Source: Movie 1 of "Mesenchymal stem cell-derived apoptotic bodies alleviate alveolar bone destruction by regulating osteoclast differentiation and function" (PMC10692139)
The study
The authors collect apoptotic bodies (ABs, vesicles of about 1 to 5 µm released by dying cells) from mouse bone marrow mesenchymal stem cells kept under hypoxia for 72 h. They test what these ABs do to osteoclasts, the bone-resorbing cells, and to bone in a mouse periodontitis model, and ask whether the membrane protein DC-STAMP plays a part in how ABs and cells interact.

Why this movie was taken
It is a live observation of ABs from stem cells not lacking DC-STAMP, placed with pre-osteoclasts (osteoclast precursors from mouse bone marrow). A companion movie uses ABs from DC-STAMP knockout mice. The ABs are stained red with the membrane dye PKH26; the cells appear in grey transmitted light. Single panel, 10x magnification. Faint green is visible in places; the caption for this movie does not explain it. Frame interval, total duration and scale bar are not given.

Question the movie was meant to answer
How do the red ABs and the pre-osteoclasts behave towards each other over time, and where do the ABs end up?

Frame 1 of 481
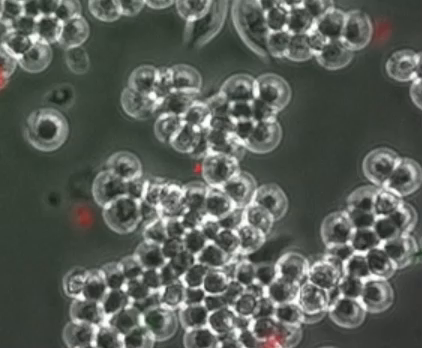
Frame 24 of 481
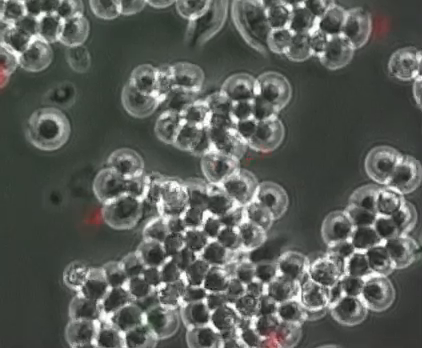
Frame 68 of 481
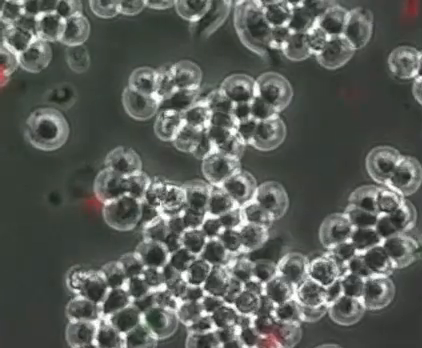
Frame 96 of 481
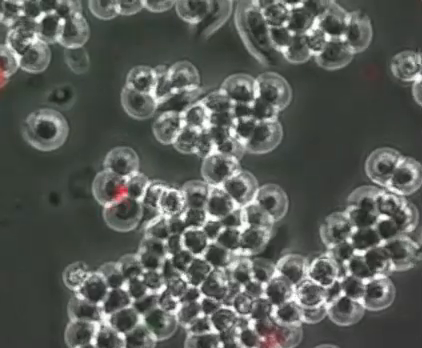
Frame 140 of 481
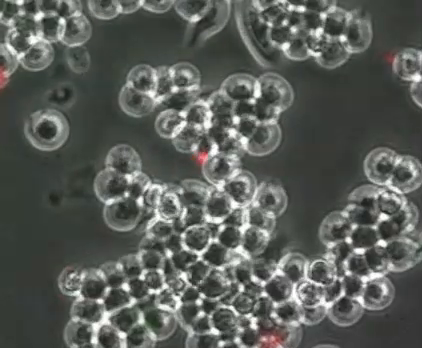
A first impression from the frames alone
The same linking precursor lets one apoptotic body pass and keeps another. Seen: the first compact PKH26 body crosses this cell by frame 24 without slowing and leaves. The larger body slows as it arrives (about 138-151), lodges at the upper contact and is still there at frame 481. The cell is the same and the drift direction similar, so cell identity alone cannot explain retention. Inference: the difference could be height above the dish, body size, exposed ligand (phosphatidylserine, DC-STAMP), the exact landing site, or a change in the cell's receptivity. This within-cell contrast is cleaner than comparing different cells or movies.

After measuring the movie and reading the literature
One vesicle passes a cell, another sticks
In one movie a small vesicle from a dying stem cell drifted across a bone-cell precursor without stopping, while one brighter, larger-looking vesicle later lodged where the same cell meets its neighbours, but with a single case of each, different paths and unknown height, the movie cannot say why.

What is missing comes first: whether the first body touched the cell, and at what height either travelled, cannot be tested in this single-plane 10x movie; nor can ligand, receptivity or internalisation. No beads were filmed.

What is seen is one cell and two encounters. A small PKH26 body crosses the precursor linking the upper and large clumps and leaves at upper right, at 15.7-19.2 px per image throughout. A body 3-4 times brighter comes later from the left clump, slows from 17 to about 10 px per image from frame 135, stops at frames 153-158 and stays to the end. The linking cell hardly moves and stage drift is small. Limits: the 481 frames hold about 100 images; 'without slowing' rests on two images over the cell, one with the body nearly invisible, and no approach speed exists.

The inference that cell identity alone cannot explain retention holds only if both bodies touched the cell. The pair is also less clean than stated: the bodies differ in brightness and width, and their lanes are 8-11 px apart, the first near mid-cell and the second into a junction with the upper clump.

I first favoured trapping at that junction. A check against my own data weakened it: the same body had almost stopped at a junction in the left clump at frames 115-119 and then left. Junctions thus kept it in 1 of 2 visits. Across the main movie, 1 of 5 scorable overlaps ended in retention and 4 did not; two dim bodies could not be scored. In the knockout movie 1 of 1 drifting body left a cell group. With passage the more frequent outcome here, one pass and one retention on a cell need no special cause. Unmatched site and height remain my best account, at about 55% (inference).

The source paper reports engulfment, not encounters, and its uptake figures are endpoint stills. Nearest opened work shows two particles treated differently by one macrophage according to timing, and tethering as a step separable from engulfment. What is new is a single undescribed pair, of low interest until many encounters are tracked in 3D with contact scored, size-matched beads and knockout ABs under the same flow.

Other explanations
Rough shares for the main cause, all inferred.
1. Size or aggregation (18%). For: the retained body is 3-4 times brighter and wider. Against: the same large body left the left clump; n=1 per size; brightness also reflects dye and focus.
2. Ligand (PS, DC-STAMP) (10%). For: the paper's endpoint data on KO and siRNA ABs. Against: no ligand is measured in the movie; both bodies come from the same preparation; 1 wild-type body and 1 KO body both passed over cells.
3. Changed receptivity of the cell, or of the second body after its stay on the left clump (10%). For: about 130 frames separate the events. Against: the linking cell shows no change in position or outline; receptivity is not measured.
4. Artefact of compression or drift (7%). For: codec ghosts and near-loss of red at frames 15-19. Against: the first body is clear on both sides of the cell, and the second stays for over 300 frames.

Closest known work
PMC1564038 (opened, passages) is nearest for one cell with two particles: zymosan placed on one macrophage, the second waiting until the first is eaten. Differs: both attached by tweezers and both finally eaten.
PMC4669813 (opened, passages): macrophage Mer separates tethering of apoptotic cells from engulfment. Differs: whole apoptotic cells, no same-cell pair.
PMC10692139 (opened, source): same movie, no encounter analysis.
PMC5689517 (opened, passages): larger size reduces internalisation of antibody-coated particles; cites enhanced attachment at 2-3 um. Differs in ligand and assay.
PMC3305454 (opened, passages): video splits Candida phagocytosis into migration, contact and engulfment. Differs in target.
PMC8190145 (opened, passages): apoptotic MSC and osteoclast formation; nothing on AB capture in the passages found.
Left as new: one undescribed pair of encounters (n=1 pass, n=1 retention) on one pre-osteoclast.

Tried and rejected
Crevice trapping as a sufficient cause: I held this at first; dropped because the second body left a junction of the left clump. Stage or cell drift: rejected. Saturation as cause of the dimming at frames 15-19: no R>=250; chroma compression remains possible. A small body stopping at (151,195), frames 158-167, as a second retention: not counted, possible ghost, though it would speak for retention of small bodies too. A dim point at (264,164), frame 287, as a fragment shed by the retained body: origin not seen. Internalisation of the retained body: not resolvable. Overlap mask was checked: 0 in medium, 1 in cells, but it covers 55% of the frame and includes halo, so it measures overlap in the image, not contact.

